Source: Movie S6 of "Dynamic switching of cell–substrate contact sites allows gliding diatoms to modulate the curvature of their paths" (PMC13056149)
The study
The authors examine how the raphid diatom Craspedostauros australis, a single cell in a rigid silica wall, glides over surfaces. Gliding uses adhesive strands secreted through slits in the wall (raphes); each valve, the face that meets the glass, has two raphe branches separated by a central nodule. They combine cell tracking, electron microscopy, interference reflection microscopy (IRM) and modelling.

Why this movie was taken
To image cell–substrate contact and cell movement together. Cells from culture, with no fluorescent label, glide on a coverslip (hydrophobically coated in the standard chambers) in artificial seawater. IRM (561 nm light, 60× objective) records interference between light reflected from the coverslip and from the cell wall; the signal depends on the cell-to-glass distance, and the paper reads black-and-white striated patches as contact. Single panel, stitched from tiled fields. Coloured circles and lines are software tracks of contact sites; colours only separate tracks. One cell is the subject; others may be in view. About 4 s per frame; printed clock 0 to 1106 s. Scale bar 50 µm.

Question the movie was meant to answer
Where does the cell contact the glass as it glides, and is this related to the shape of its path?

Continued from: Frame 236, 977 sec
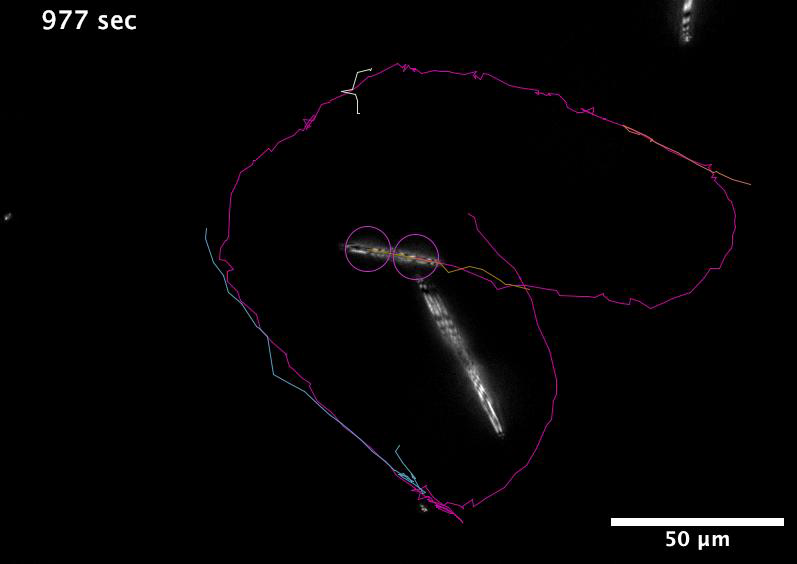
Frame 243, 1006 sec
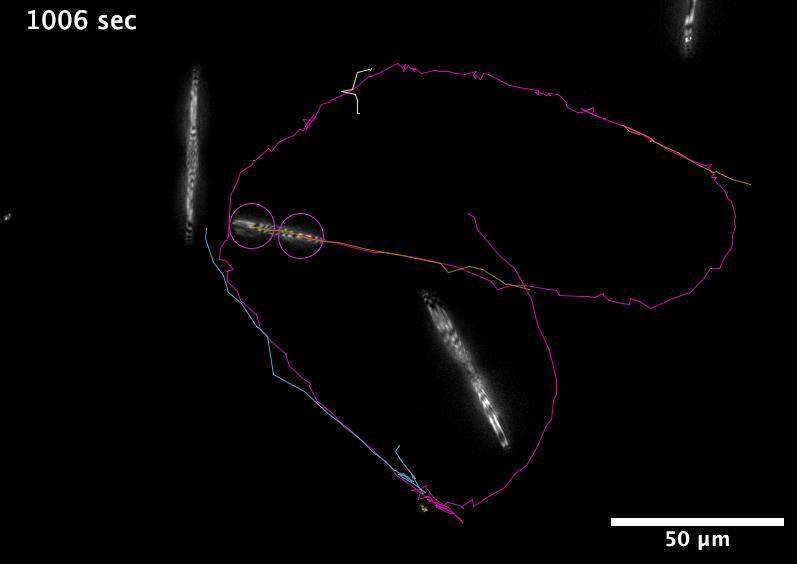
The cell glides straight on two grips, but its burst of speed does not last, so its traction is varying while both raphe branches stay close to the glass. It holds about 2.2 µm/s until 981 s, drops to roughly 0.6 µm/s by 990 s, then recovers to 1.2–1.4 µm/s, covering some 34 µm without reversing. Lost drag alone, my earlier suggestion for the burst, now looks insufficient: the slowdown comes in the open, clear of the long neighbour. Changing motor activity, strand engagement or opposition between the branches could each explain it.

The axis stays within about 6°, and the rear contact follows the front one, again fitting two grips that hold a rigid wall in line. By 1006 s the front fringes look broader and fainter, perhaps an early tilt or roll.

The long neighbour creeps 3–4 µm, then stays nearly still despite its fringes. Another body of about 50 µm, fringed along its length, runs nearly straight at 2.3–3.4 µm/s to within about 12 µm ahead of the tracked cell.

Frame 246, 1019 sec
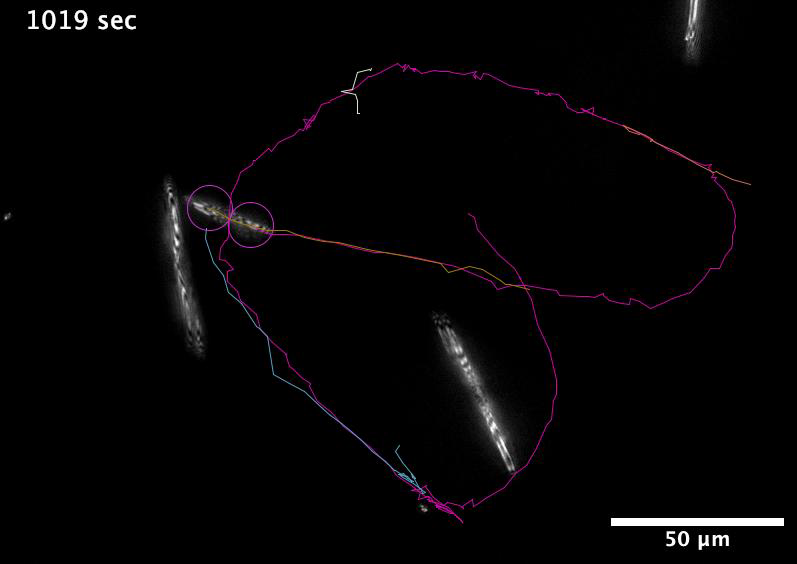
The cell, still gripping under both raphe branches, probably runs into a second long neighbour crossing its path, shoving it aside as its own wall swivels. As the tip closes to about 4–6 µm from the neighbour's midline, the cell advances at only about 0.7–1 µm/s, then reaches about 1.5 µm/s by 1019 s. Between 1010 and 1015 s its axis turns about 10° clockwise and stays turned, again showing that double contact limits pivoting without forbidding it.

The neighbour first shifts slightly sideways when the tip lies beside its middle. It then swings about 12° counterclockwise by 1019 s, with the tip beside its rear half. That is what a push behind its centre would do to a rigid unit, as in the earlier encounter, although strand coupling remains possible. It keeps gliding at 2–3 µm/s.

The tracked cell's front stripes stay broad and dim until 1015 s, then sharpen, suggesting a temporary roll or tilt rather than release. The other long neighbour slips forward about 7 µm, mostly before 1015 s, then stops.

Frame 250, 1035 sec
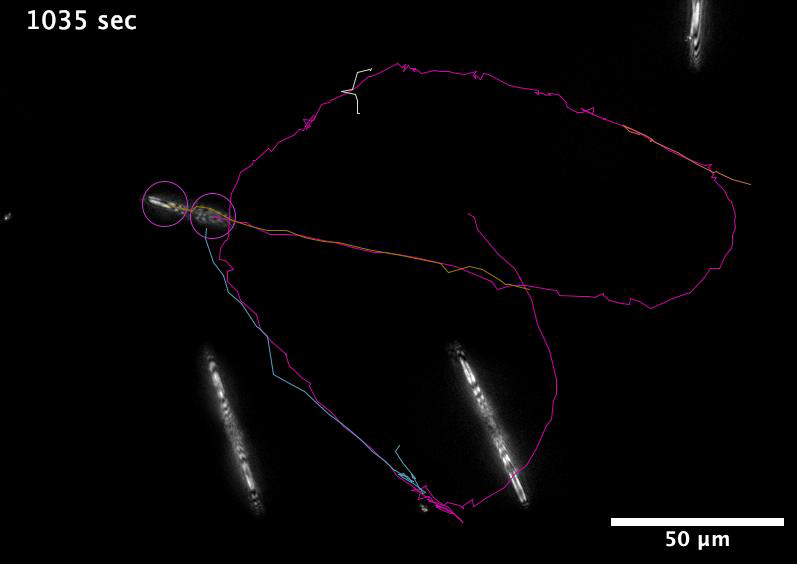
The cell springs back from its deflection, nearly stalls, then hands its grip from the rear raphe branch to the front and surges. As its tip clears the crossing neighbour's trailing end by 1027 s, its axis swings back about 10° counterclockwise, repeating the recovery seen after the first encounter.

Freed of the neighbour, the cell nevertheless creeps at only about 0.2–0.4 µm/s, so obstruction cannot explain the slowdown. At 1031 s the front half is a diffuse glow over a sharp rear patch; by 1035 s the front is crisp and the rear only weakly grainy, as if the rigid wall rocks like a see-saw. The cell covers about 8 µm during that switch, close to 2 µm/s. As in the earlier handover, the front branch probably pulls, perhaps free of opposing rear traction.

The neighbour turns about 6° more, then glides straight at 2.5–4 µm/s. Its stripes blur until 1031 s, suggesting a roll or lift that does not cost it traction. The other long neighbour restarts after 1023 s at nearly 1 µm/s.

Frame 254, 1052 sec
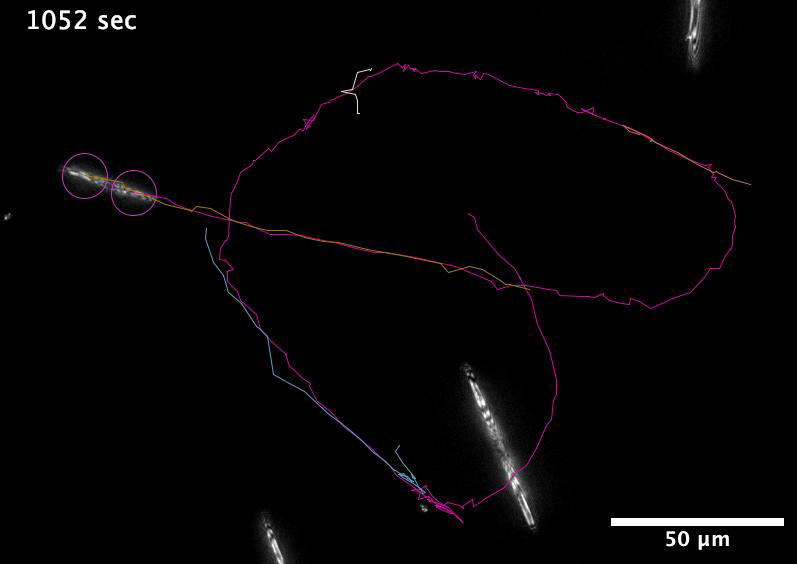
The cell sets its rear half back down, slows as it lands, then surges on two grips. The rear gains grain from 1040 s and is speckled and striped by 1044 to 1048 s, while the front stripes soften at 1048 s and then narrow again, as if the wall is settling from its see-saw tilt. Speed falls from about 1.8 µm/s to 0.5–0.7 µm/s by 1048 s, then jumps to about 2.6 µm/s. The first handover had the same order, so a newly landed raphe branch may resist until its traction aligns, though motor activity could also have dipped. The surge with both halves close to the glass means that fast gliding does not require releasing the rear.

The axis turns only about 5° clockwise over some 25 µm, and the rear contact follows the front one, again fitting straight gliding on two contacts.

The crossing neighbour is leaving view along a straight line at about 3 µm/s. The other long neighbour stays nearly still until 1048 s, then slips about 5 µm with its fringes unchanged, so its traction too can switch on without new contact.

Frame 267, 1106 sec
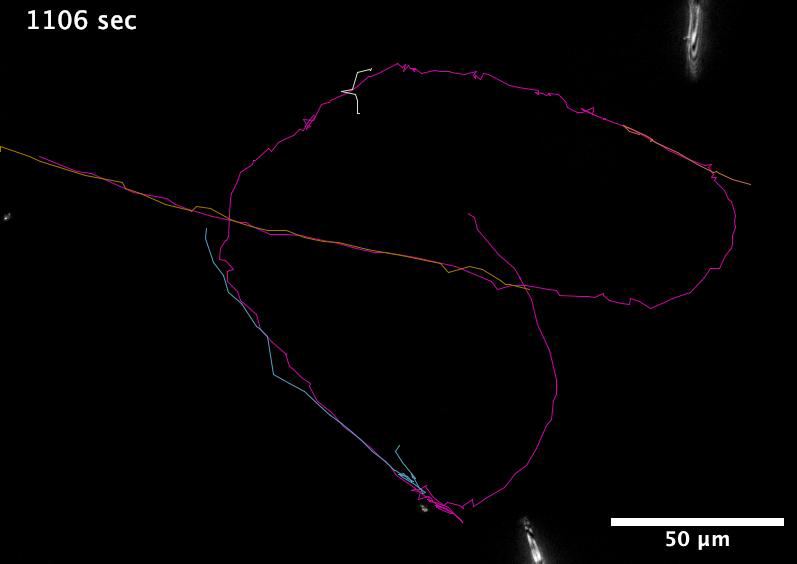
The cell ends by gliding out of view on two grips, averaging about 2 µm/s from 1052 to 1069 s but in bursts, from about 3.3 µm/s down to 1 µm/s and up again. Traction along both raphe branches now probably adds up in one direction, though its strength still varies. Both halves stay speckled and striped at 1060 s, and the axis shifts only a few degrees. By 1069 s only the rear is visible.

The long neighbour, also striped under both halves, travels about 48 µm straight along its axis, pausing for about 8 s near 1065–1073 s and reaching about 2 µm/s soon after. Double contact again holds the heading but not the speed. A third cell, partly in view, creeps only a few micrometres.

Across the movie, the tracked cell turned a net 500° or so clockwise during about 620 s with its front half raised or barely touching, but less than 10° net during about 340 s with both halves firmly down. One grip therefore permits pivoting, but the fairly straight one-contact run before 728 s shows it does not dictate it. The source of the clockwise bias remains open.

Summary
*Craspedostauros australis* is a rigid cell. Other work suggests that diatoms like it glide when myosin pulls adhesive strands along the raphes. IRM shows this cell changing which half lies close to the glass. From two patches at 0 s it soon raised its leading half and, despite a brief double contact near 37 s, swept clockwise on its rear contact until about 162 s. With both halves down (166–311 s) it shuttled, then ran nearly straight. The front lifted and landed repeatedly between 316 and 357 s, then stayed up while a second clockwise turn ran on the rear contact to 449 s. After a stall with the front partly lowered (about 495–519 s), both halves gripped firmly at 524–536 s and the heading held; once the front lifted it turned again, crept, then glided fairly straight on the rear to 728 s. Double contact returned at 736–790 s. Front release by 794 s preceded a third turn of about 155–160° by 911 s. The front became the closer contact for a few seconds at 944 s and again at 1035 s, with the rear reduced to weak grain; otherwise both halves mostly stayed down as the cell ran almost straight out of view by about 1073 s.

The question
The movie answers where clearly, and the link to path shape fairly well for this one cell. The cell comes close to the glass under one half or both, flanking a dimmer middle, as expected for two raphe branches beside a central nodule (0, 1006 s). With the front raised or barely touching, it turned a net 500° or so clockwise in about 620 s; with both halves firmly down, it turned less than 10° net in about 340 s, and no more than about 16° net in any bout. Turning started or resumed at front release (316, 361, 540, after 794 s), consistent with one contact permitting pivoting about the trailing half, as reported for other raphid diatoms (PMC11962607). In the study's Movie S7 another cell circles on one contact and runs straight once both halves are down. The fairly straight single-contact run before 728 s, an early neighbour that curved on two patches, brief 10° deflections on two contacts and the small sample limit the rule. IRM shows proximity, not traction.

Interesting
First, all the large turns were clockwise in this view, and the circling cell in Movie S7 also turns clockwise. This could reflect raphe curvature or off-axis traction. Confidence is low to moderate, from two cells. Tracking many cells, then identifying the valve against the glass and its raphe shape by electron microscopy, would test it.

Second, firm contact of a previously raised half was often followed by hesitation or reversal (166–187, 528–536, 736–757, 948, 1044–1048 s), and motion twice resumed as the front lifted (540, 794 s). The branches may briefly oppose each other; in this species two labelled myosins can run oppositely in the two halves of slow or reversing cells (PMC11420354). The timing is fairly secure, the mechanism uncertain, since slowing also occurred without landing. Labelled myosin imaged together with IRM, or beads on each branch, could show the direction of pull.

Third, near two long neighbours (956–977, 1010–1027 s), the cell turned about 10° clockwise and then swung back, while each neighbour rotated counterclockwise. Contact between rigid walls could explain this, and so could shared strands. I am moderately confident of mechanical coupling, less so of its form. Strand labelling, or encounters with inert rods, would help separate them.

